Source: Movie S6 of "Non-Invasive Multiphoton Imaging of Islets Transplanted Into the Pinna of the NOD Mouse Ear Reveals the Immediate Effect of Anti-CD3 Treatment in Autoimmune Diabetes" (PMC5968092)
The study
The authors graft islets into the ear pinna of diabetes-prone NOD mice, image immune cells there through the skin of the anaesthetised animal, and test what a non-FcR-binding (aglycosyl) anti-CD3 antibody does to them.

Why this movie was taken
It is the control-antibody recording in a before/control/anti-CD3 series on the same graft area. NOD-scid islets were grafted into a NOD-hCD2-GFP recipient and imaged on day 7, after 20 µg isotype control antibody (against human CD3, non-binding in mouse) given i.v.; imaging started no more than 5 min after injection. Green: GFP T cells. Red: blood vessels (i.v. quantum dots). Blue/cyan: collagen (second harmonic signal). White spheres and coloured lines appear to be tracking-software overlays, the lines coloured by time; the paper does not explain them. Single panel, Z-stack rendering; 31 frames, about 30 s apart, printed clock 0 to 15 min. Scale bar 50 µm. The islet is not labelled.

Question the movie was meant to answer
How do T cells at the graft move after control antibody injection?

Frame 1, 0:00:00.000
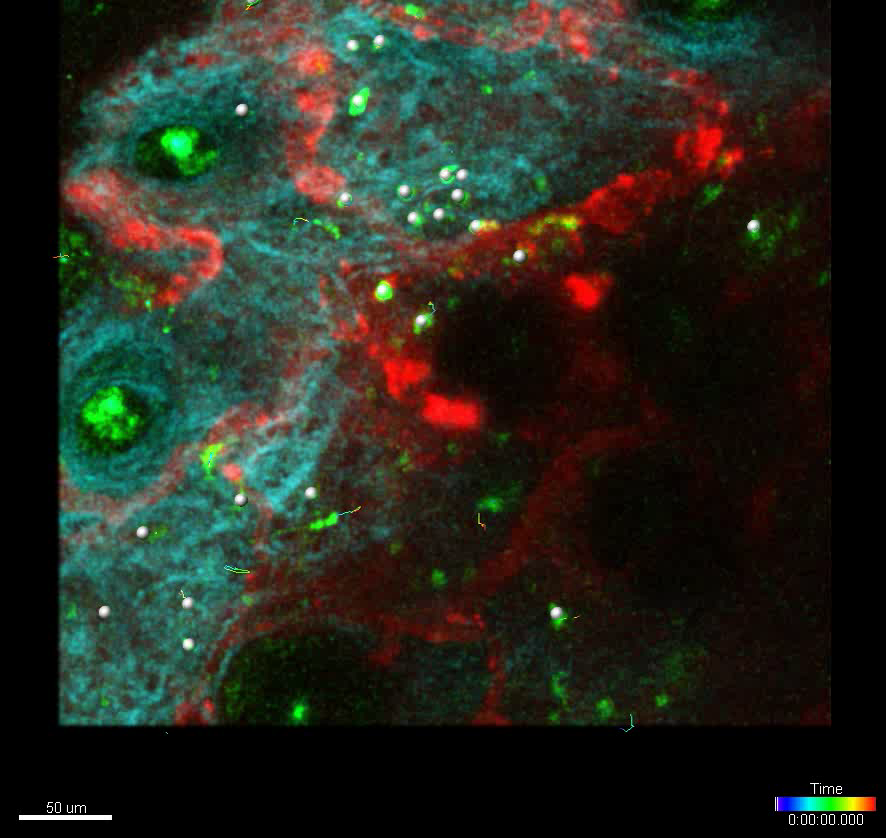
The recipient's T cells are spread through vascularised ear skin around a week-old islet graft, most of them outside the vessels. The islets came from NOD-scid donors, which lack T and B cells, so GFP T cells here should belong to the recipient. They normally enter through vessel walls, then crawl by actin-driven amoeboid movement along matrix and vessels, pausing where their T-cell receptor meets antigen on presenting cells. CD3 is that receptor's signalling partner. The control antibody cannot bind mouse CD3, so this recording should capture motility without direct CD3 engagement, the reference for the anti-CD3 movie.

Around a dozen or more compact GFP cells, roughly 10 µm across, sit in the tissue. Several gather in collagen-rich dermis beside a quantum-dot-filled vessel, and some overlap its edge, perhaps perivascular or adherent to the wall. Most look rounded, while a few are stretched, a shape that suggests crawling. The large bright cores inside concentric collagen sheaths are probably autofluorescent hairs in their follicles, not T cells. The collagen-poor dark spaces ringed by vessels could be fat, glands or graft, so I cannot place the islet border. One frame shows positions and shapes; whether these cells are patrolling or held in place must come from the next minutes.

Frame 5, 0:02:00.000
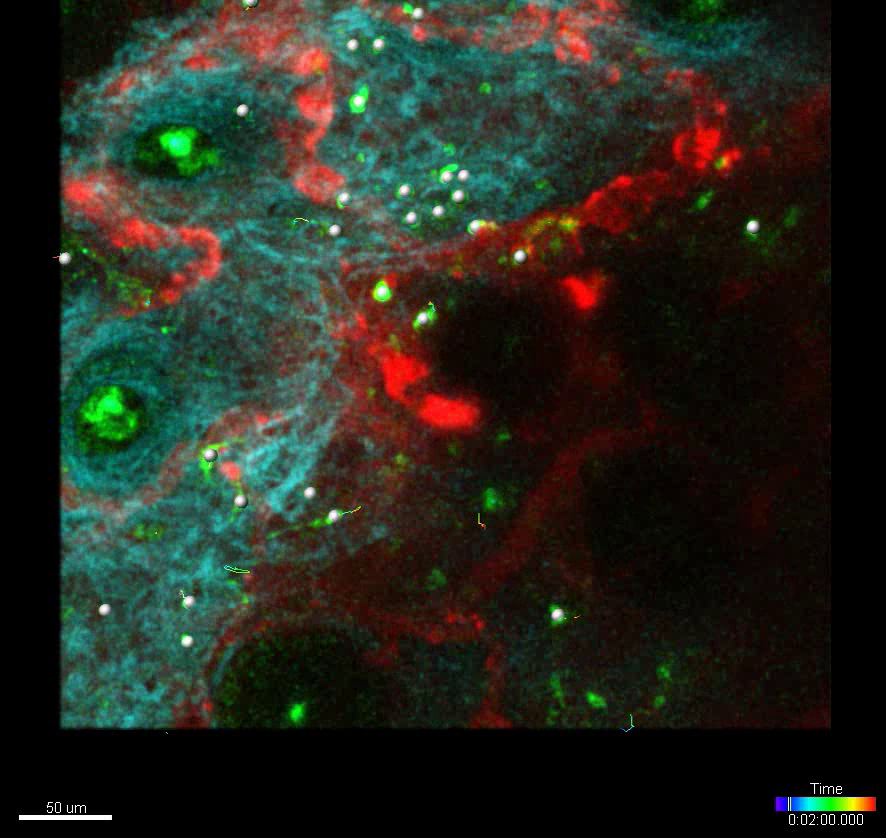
Most of the T cells hold their positions over these two minutes while a few reshape where they sit, so the population looks more retained than patrolling. The group in the collagen-rich dermis keeps its arrangement, and the bright round cells beside the vessel stay within about 2 µm. In inflamed mouse ear skin most transferred Th1 cells average more than 2 µm per minute [PMC7393769], so ordinary crawling should show here.

Two cells are clearly active. The elongated cell below the vessels draws its rear out into a trailing process, about 25 µm from tip to tip, while its body creeps only about 3 µm, and a compact cell near the margin of the looser tissue crawls 6–7 µm, about 3 µm per minute. The elongated shape probably reflects an actin-driven front pulling on a rear that is still attached. The branched cell by the lower follicle dims and partly recovers without changing place.

GFP along the large vessel flares for one frame at 1:00, when the nearby collagen also brightens, so a brief depth change is likelier than arriving cells. Adhesion, antigen contact or confinement by collagen could each hold the still cells. The tracker also marks a hair core at times, so its spheres may overstate arrest.

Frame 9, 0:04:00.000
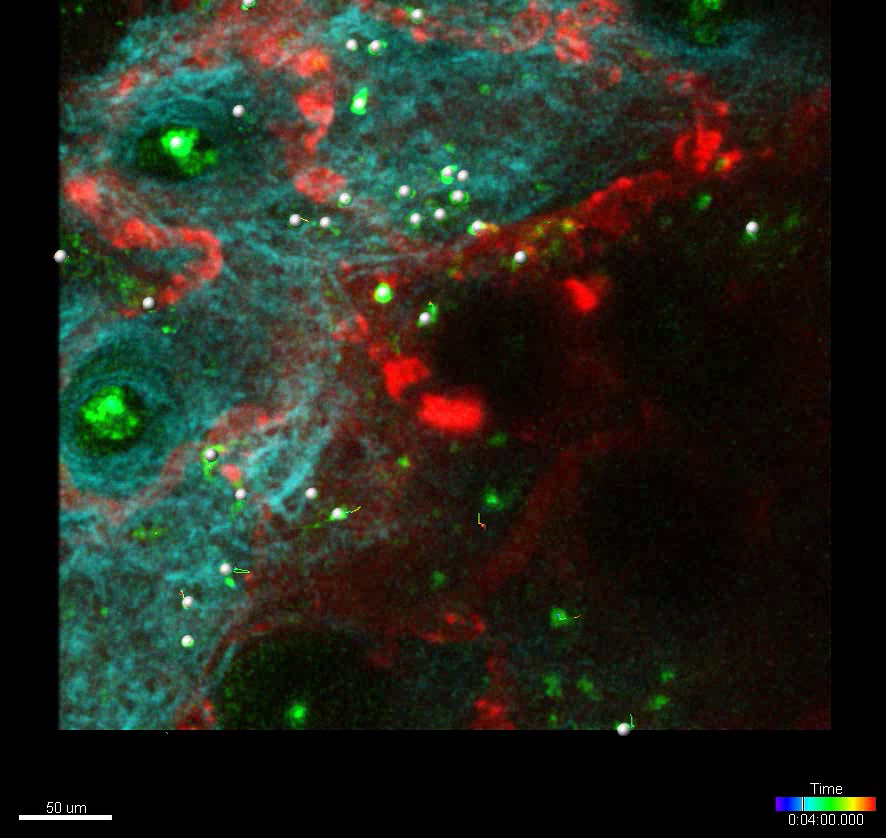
The T cells stay mostly in place, continuing the retention seen earlier: the dermal group keeps its arrangement, and the bright round cells by the vessel advance no more than the surrounding tissue. Four minutes of steady position makes a brief pause less likely and favours lasting adhesion, antigen contact or confinement, which the movie cannot separate.

The elongated cell's trailing streak shortens and fades while its GFP gathers a few micrometres farther forward, by about 2 µm at the tracker's mark and nearer 4 µm at the brightest part. This is probably a stretched rear being drawn up to the body, though part of it may have left the imaged depth. Near the lower edge of the collagen, a compact cell becomes clear by 2:30 and remains; it may have crawled up into better view. In the looser tissue, the cell that was already crawling shifts another 8 µm, about 4 µm per minute, and another rounds up, so retention is not shared by every T cell.

No collective stop, start or rounding appears, as expected if the control antibody leaves mouse CD3 unengaged, but only the pre-injection recording can show whether this is baseline.

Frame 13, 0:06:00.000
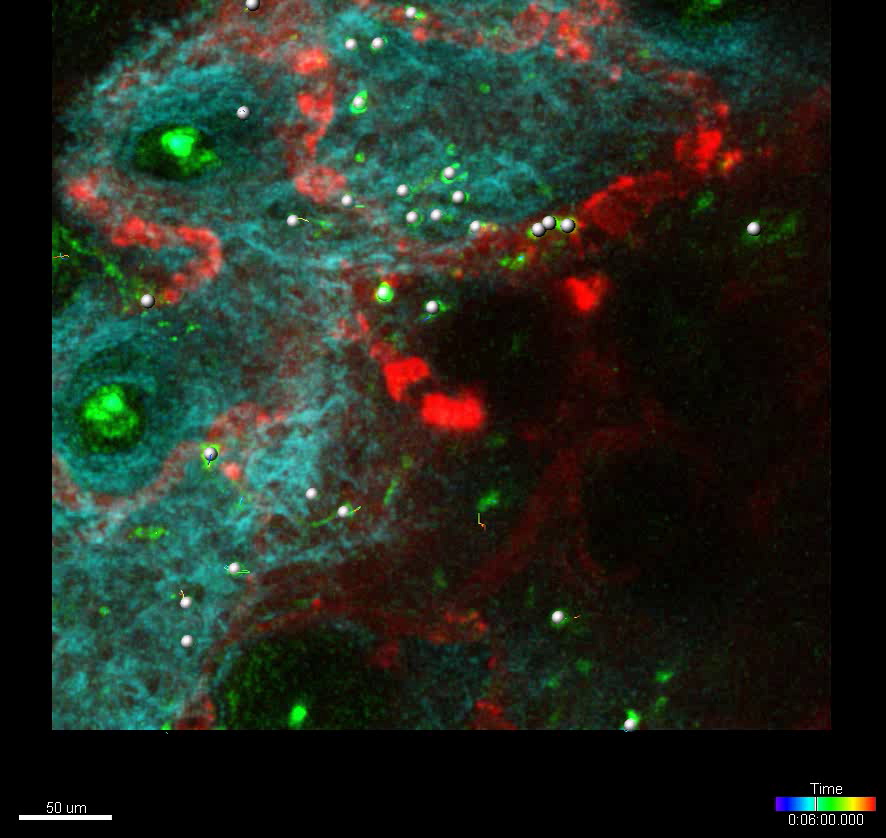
The dermal T cells still hold their places while several cells outside the dense collagen crawl, so retention depends on where a cell sits. In the looser tissue, the cell moving since the start travels about another 11 µm, roughly 5 µm per minute, and by about 5:00 a new GFP cell comes in over the edge of the field. One of the two bright round cells beside the vessel moves about 7 µm into the looser side while its neighbour stays, so adjacent cells are held differently.

The cell by the lower follicle stretches into a long process by 4:30, then pulls back into a compact body beside the vessel by about 5:00. This is probably actin-driven protrusion followed by myosin-driven retraction around an anchored body, though depth could contribute. The elongated cell's streak is visible again while its body gains 3–5 µm.

Above it, a slender GFP streak appears at 5:30 about 15 µm from a small rounded cell that dims but stays where it was. They are therefore separate bodies, and the collagen brightens at the same time, so the streak probably came into the imaged depth. Along the vessel edge, GFP was already present before the new spheres appeared, so they do not show arriving cells.

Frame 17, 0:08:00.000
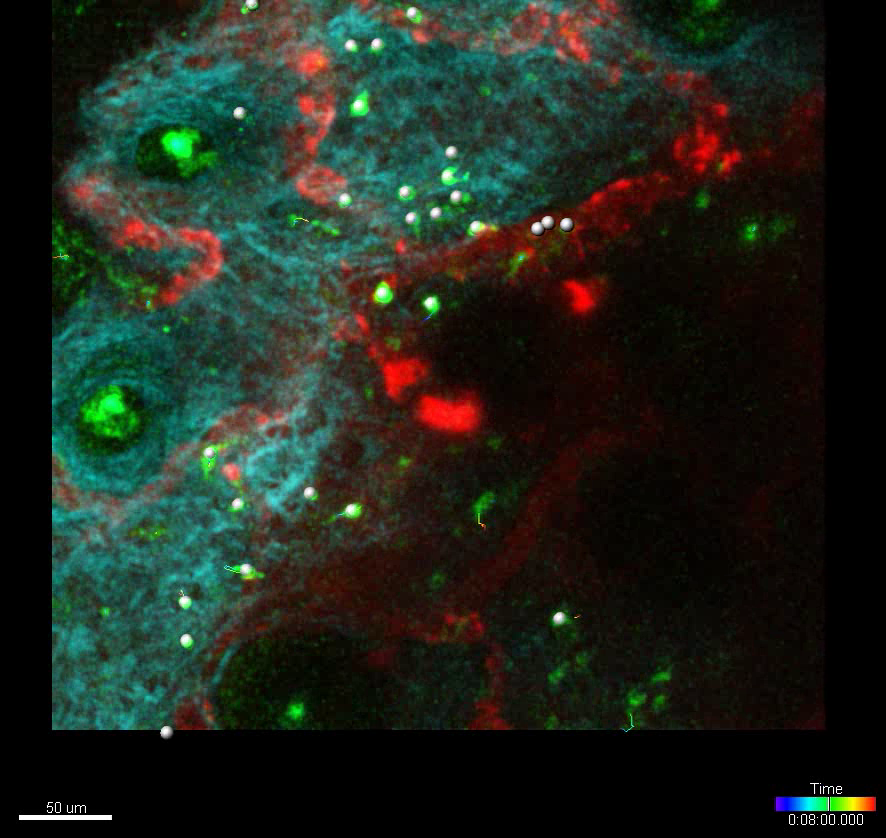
T cells outside the dense collagen keep creeping while the dermal group is held in place, so motility persists without control-antibody engagement of CD3. The cell that came in at the edge of the looser tissue now crawls about 9 µm farther in, over 4 µm per minute, the fastest clear mover, whereas the cell that had been crawling there since the start slows to about 3 µm. The elongated cell rounds up as its trailing process shortens, and its body sits about 4 µm further along: probably myosin-driven rear retraction bringing the cell up to its front. The cell near the lower edge of the collagen stretches by 6–9 µm until it reaches the nearby vessel.

By the lower follicle, the compact cell spreads again along the vessel, with a separate GFP cell below it that has been there since the start.

Between 6:30 and 7:00 the imaged depth apparently changes: the collagen dims, and GFP at the vessel edge and the slender streak fade together. Lost GFP under the vessel-edge spheres therefore need not mean departure, and the rounded cell beside the streak simply stays. At 7:30 a GFP streak over 20 µm long lies along the large vessel for one frame, probably a cell carried past by blood flow. The dermal group keeps its arrangement.

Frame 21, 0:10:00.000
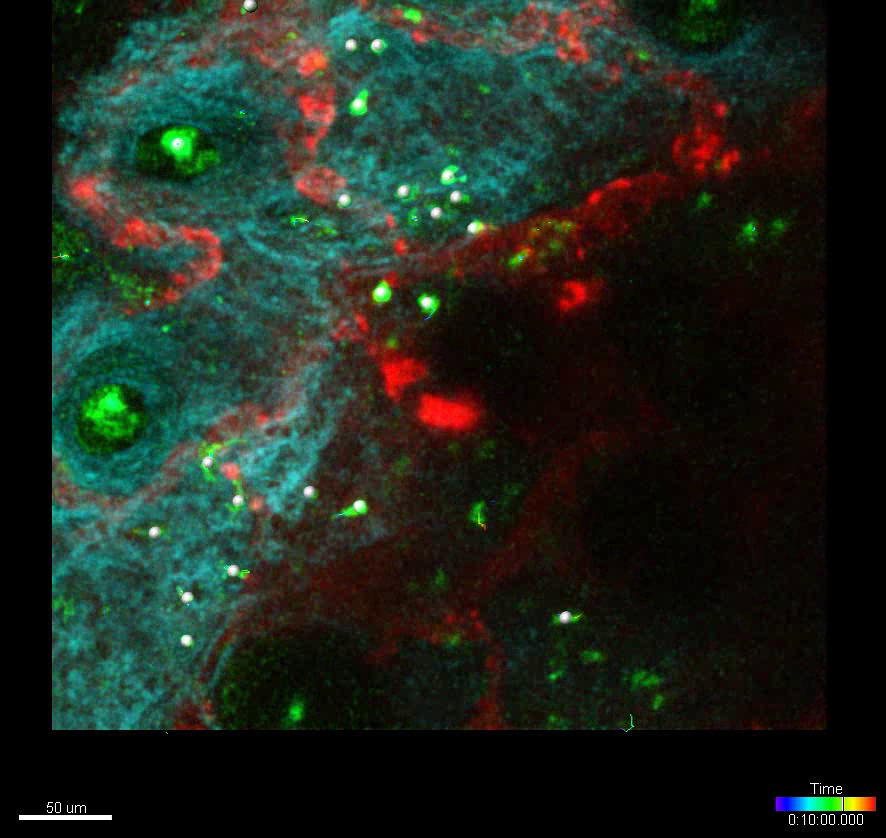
The T cells divide more clearly into a held dermal group and creeping cells in looser tissue, with no sign of collective arrest about 10 minutes into the control recording. The cell that entered at the field edge crawls about another 13 µm, around 6 µm per minute, and comes up against a second T cell there. The earlier crawler turns and moves about 7 µm on a new heading. Such speeds and turning are ordinary interstitial crawling, so these cells can still generate traction.

The elongated cell changes from a rounded body to a wedge and advances about 4–5 µm with a short tail behind, probably by actin-driven extension at its front with a still-attached rear. Another cell nearby, below the vessels, stretches and shifts about 6 µm. The cell at the lower edge of the collagen still spans its earlier and later positions, so the marker's 6 µm fall-back between 9:00 and 9:30 may only be a switch between its ends.

At the vessel edge, GFP returns where it had faded and persists after the spheres vanish, and the slender streak reappears briefly at 8:30 with it, supporting a depth change rather than departing cells. The dermal group and the bright round cells below the vessel hold their places, so adhesion, antigen contact or confinement all remain possible.

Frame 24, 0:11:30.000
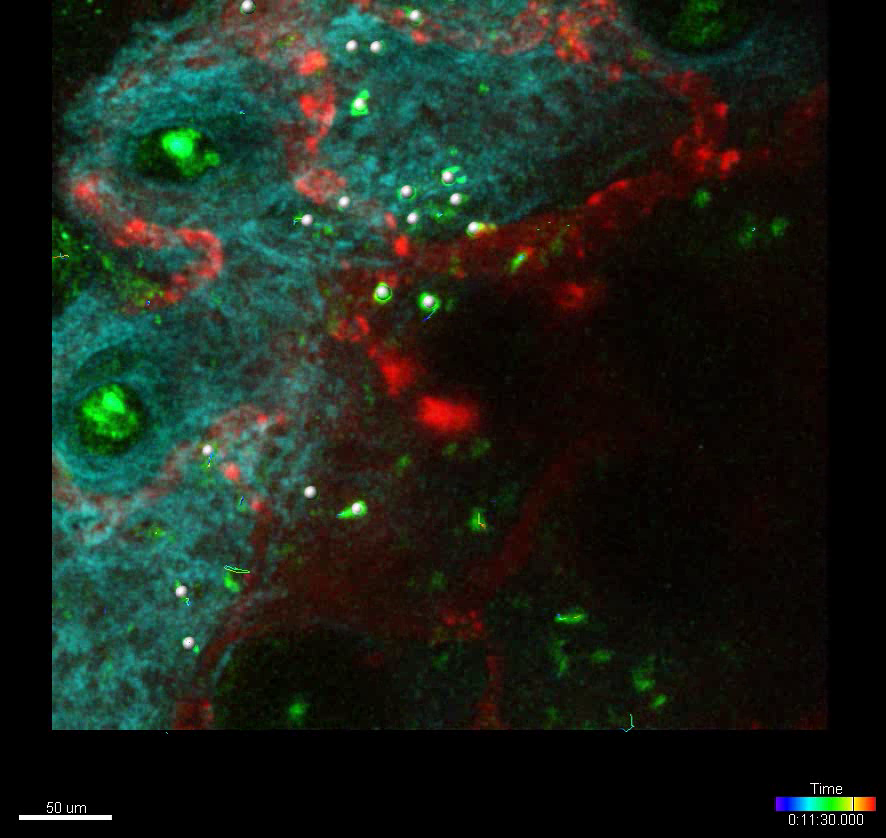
The dermal T cells remain anchored, and the elongated cell that had been creeping now pauses, while creeping elsewhere goes on. The elongated cell keeps its wedge shape and short tail, but its body stays within about 2 µm of its starting place, suggesting that its stretch-and-recoil crawling is intermittent, perhaps because the rear stays attached. The cell at the lower edge of the collagen withdraws from the vessel by 10:30 and heads back the way it came, and one cell in the looser tissue gains about 4 µm, so the pause is not shared.

The cell beside the vessel by the lower follicle draws its branched outline into a compact body by 10:30, probably by retracting its processes. Its GFP then almost disappears by 11:30. The collagen bundle beside it and the GFP along the vessel edge fade over the same period, so a depth change explains this better than departure or death.

In the dermal group, one sphere jumps about 10 µm while faint GFP remains near its former place, so this is probably a tracking switch rather than a crawling cell. Small GFP bodies appear inside vessels for one frame at 11:00, probably cells carried by the blood. The bright round cells below the vessel stay put, again without collective arrest or rounding.

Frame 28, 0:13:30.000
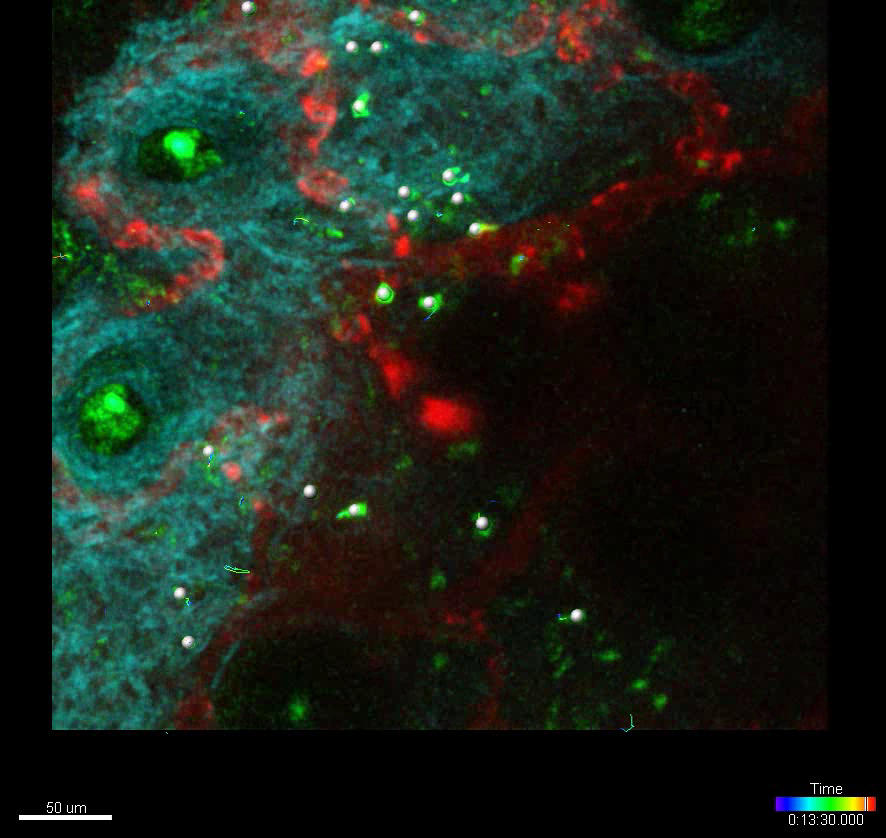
The dermal T cells remain anchored and the elongated cell is still paused, but other cells keep travelling. The elongated cell keeps its front-to-rear shape, a body with a short trailing process, yet gains no ground, so being polarised is not enough for travel. Its traction may be too weak to free an attached rear, or adhesion may be holding it.

The cell at the lower edge of the collagen crawls about 10 µm away from its earlier position by 13:00, back along its route, and then dims; it may be moving deeper or slipping out of the imaged depth. Just below the brightest vessels, a faint cell that has been creeping slowly reaches a dim GFP body beside it, and their signals merge by 13:30. That could be a cell contact or only overlap in depth. A stretched cell along the large vessel becomes more compact.

At 12:00, and again at 13:00 beside the dermal group, a small GFP streak shows in or against a vessel for one frame only. A passing blood-borne cell explains this better than a tissue cell changing shape. Weak GFP briefly returns by the lower follicle, supporting a depth change there. New spheres in the looser tissue mark cells already present, so they show no recruitment. Collective arrest is still absent.

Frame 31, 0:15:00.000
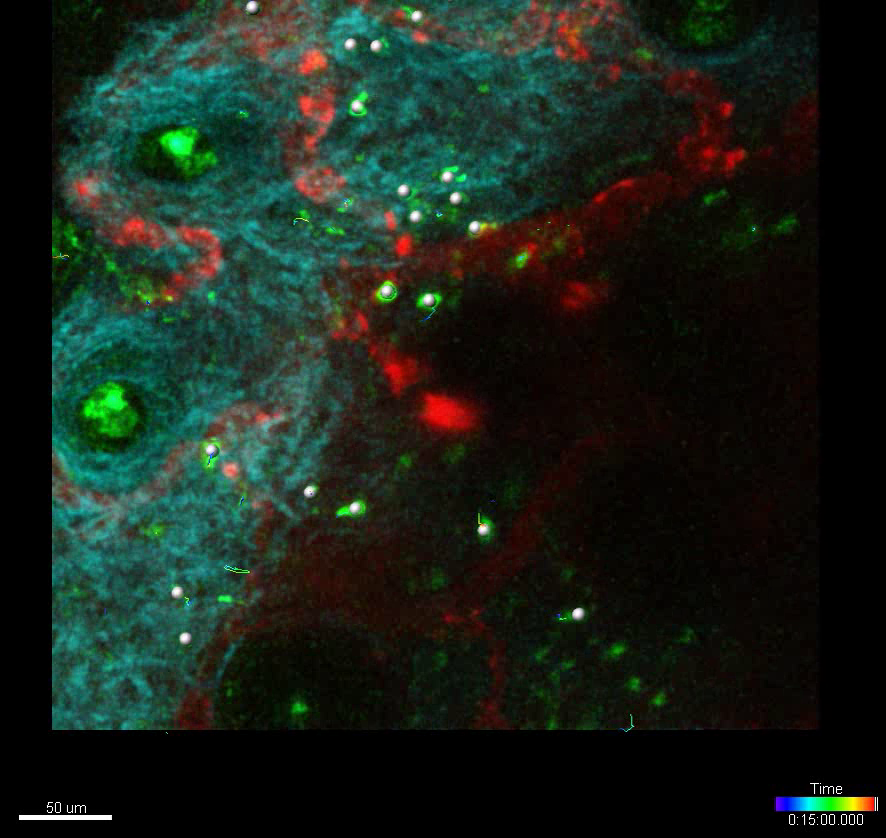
The dermal T cells finish the 15 minutes anchored, while cells in the looser tissue still creep, with no collective arrest or rounding. The elongated cell keeps its body and short tail but does not advance. A cell in the looser tissue stretches by 14:30 and then sits about 4 µm further along, and the long-distance crawler near the field edge gains about 5 µm, both around 3 µm per minute, so crawling has not stopped. The compact cell along the large vessel lengthens again, probably actin-driven probing around a held body.

By the lower follicle, GFP brightens as neighbouring collagen fibres sharpen, strengthening the depth explanation for its earlier fading. A short GFP streak near the lower collagen edge lies within about 10 µm of where the crawling cell dimmed, so it is probably the same cell back in view.

After control antibody, then, the dermal cells are retained while some neighbours outside the dense collagen crawl normally. Adhesion, antigen contact and confinement remain unresolved for the held cells. Any slowing by anti-CD3 would show most clearly in the looser tissue, because the dermal group has little motion to lose.

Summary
The recipient's GFP T cells occupy vascularised skin around the graft, and most are retained while a minority crawl, mainly outside the dense collagen. The control antibody cannot bind mouse CD3, so this motility should proceed without the antibody engaging it. From 0:00 to 15:00 the dermal group keeps its arrangement, and one bright round cell beside the vessel stays within about 2 µm, while its neighbour moves 8–9 µm between 4:00 and 8:00 and then pauses.

In the looser tissue, one cell crawls throughout and ends about 30 µm from its start, turning on the way. Another enters the field by about 5:00 and covers more than 25 µm by 10:00, reaching about 6 µm per minute. The elongated cell stretches, recoils and advances about 15 µm until about 10:00, probably by actin-driven extension and myosin-driven rear retraction, then stalls while still polarised. A cell at the lower edge of the collagen reaches a vessel and crawls back. Apparent losses by the lower follicle and vessel edge fit depth changes better than departure or death. Adhesion, antigen contact and confinement could each explain the retention.

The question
The movie answers the question largely, for one field. After control antibody, most trackable T cells stay within a few micrometres for 15 minutes. About a quarter of the GFP bodies that can be followed end more than 5 µm away; the clear crawlers end roughly 10–30 µm away, at about 2–6 µm per minute. Comparing 0:00 with 15:00 shows the fixed dermal group; 4:30 to 10:00 shows the entering cell; 8:00 to 15:00 shows the elongated cell stalling. No collective arrest or rounding appears. The pre-injection recording of the same graft (Movie S5) already shows the same dermal group held in place and a similar share of movers, so the control injection has no obvious effect. A small effect cannot be excluded from one pair of recordings. Depth changes, tracker switches and the unmarked islet also limit the answer, including whether these cells contact graft antigen.

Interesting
1. Most net movement occurs outside dense collagen: about 8 of 24 followed bodies there end more than 5 µm away, against 3 of 24 within it. Matrix may confine dermal T cells, or resident cells may adhere there; in other work, resting skin holds mostly immotile regulatory T cells [PMC8143438]. Low to moderate confidence. Test: relate drift-corrected three-dimensional tracks to local collagen signal, then block integrins or label resident-memory markers.

2. The elongated cell stays polarised while stalled, and two round cells about 25 µm apart behave differently. Motility may be limited by rear release or by individual contacts rather than by a shared signal. Moderate confidence in the behaviour, low in the cause. Test: image calcium or F-actin reporters with labelled antigen-presenting cells, and inhibit myosin or block MHC.

3. Small quantum-dot-filled bodies near the dermal group's vessel are bright by 11:30 and persist, even into the later anti-CD3 recording, while the diffuse signal in deeper vessels falls by about half. Dots may be leaving the plasma and collecting in phagocytes or stalled capillary segments, though depth change also contributes. Low to moderate confidence. Test: inspect the raw stacks, label endothelium and macrophages, and image flow faster; single-frame GFP streaks in the vessels suggest some blood still flows.

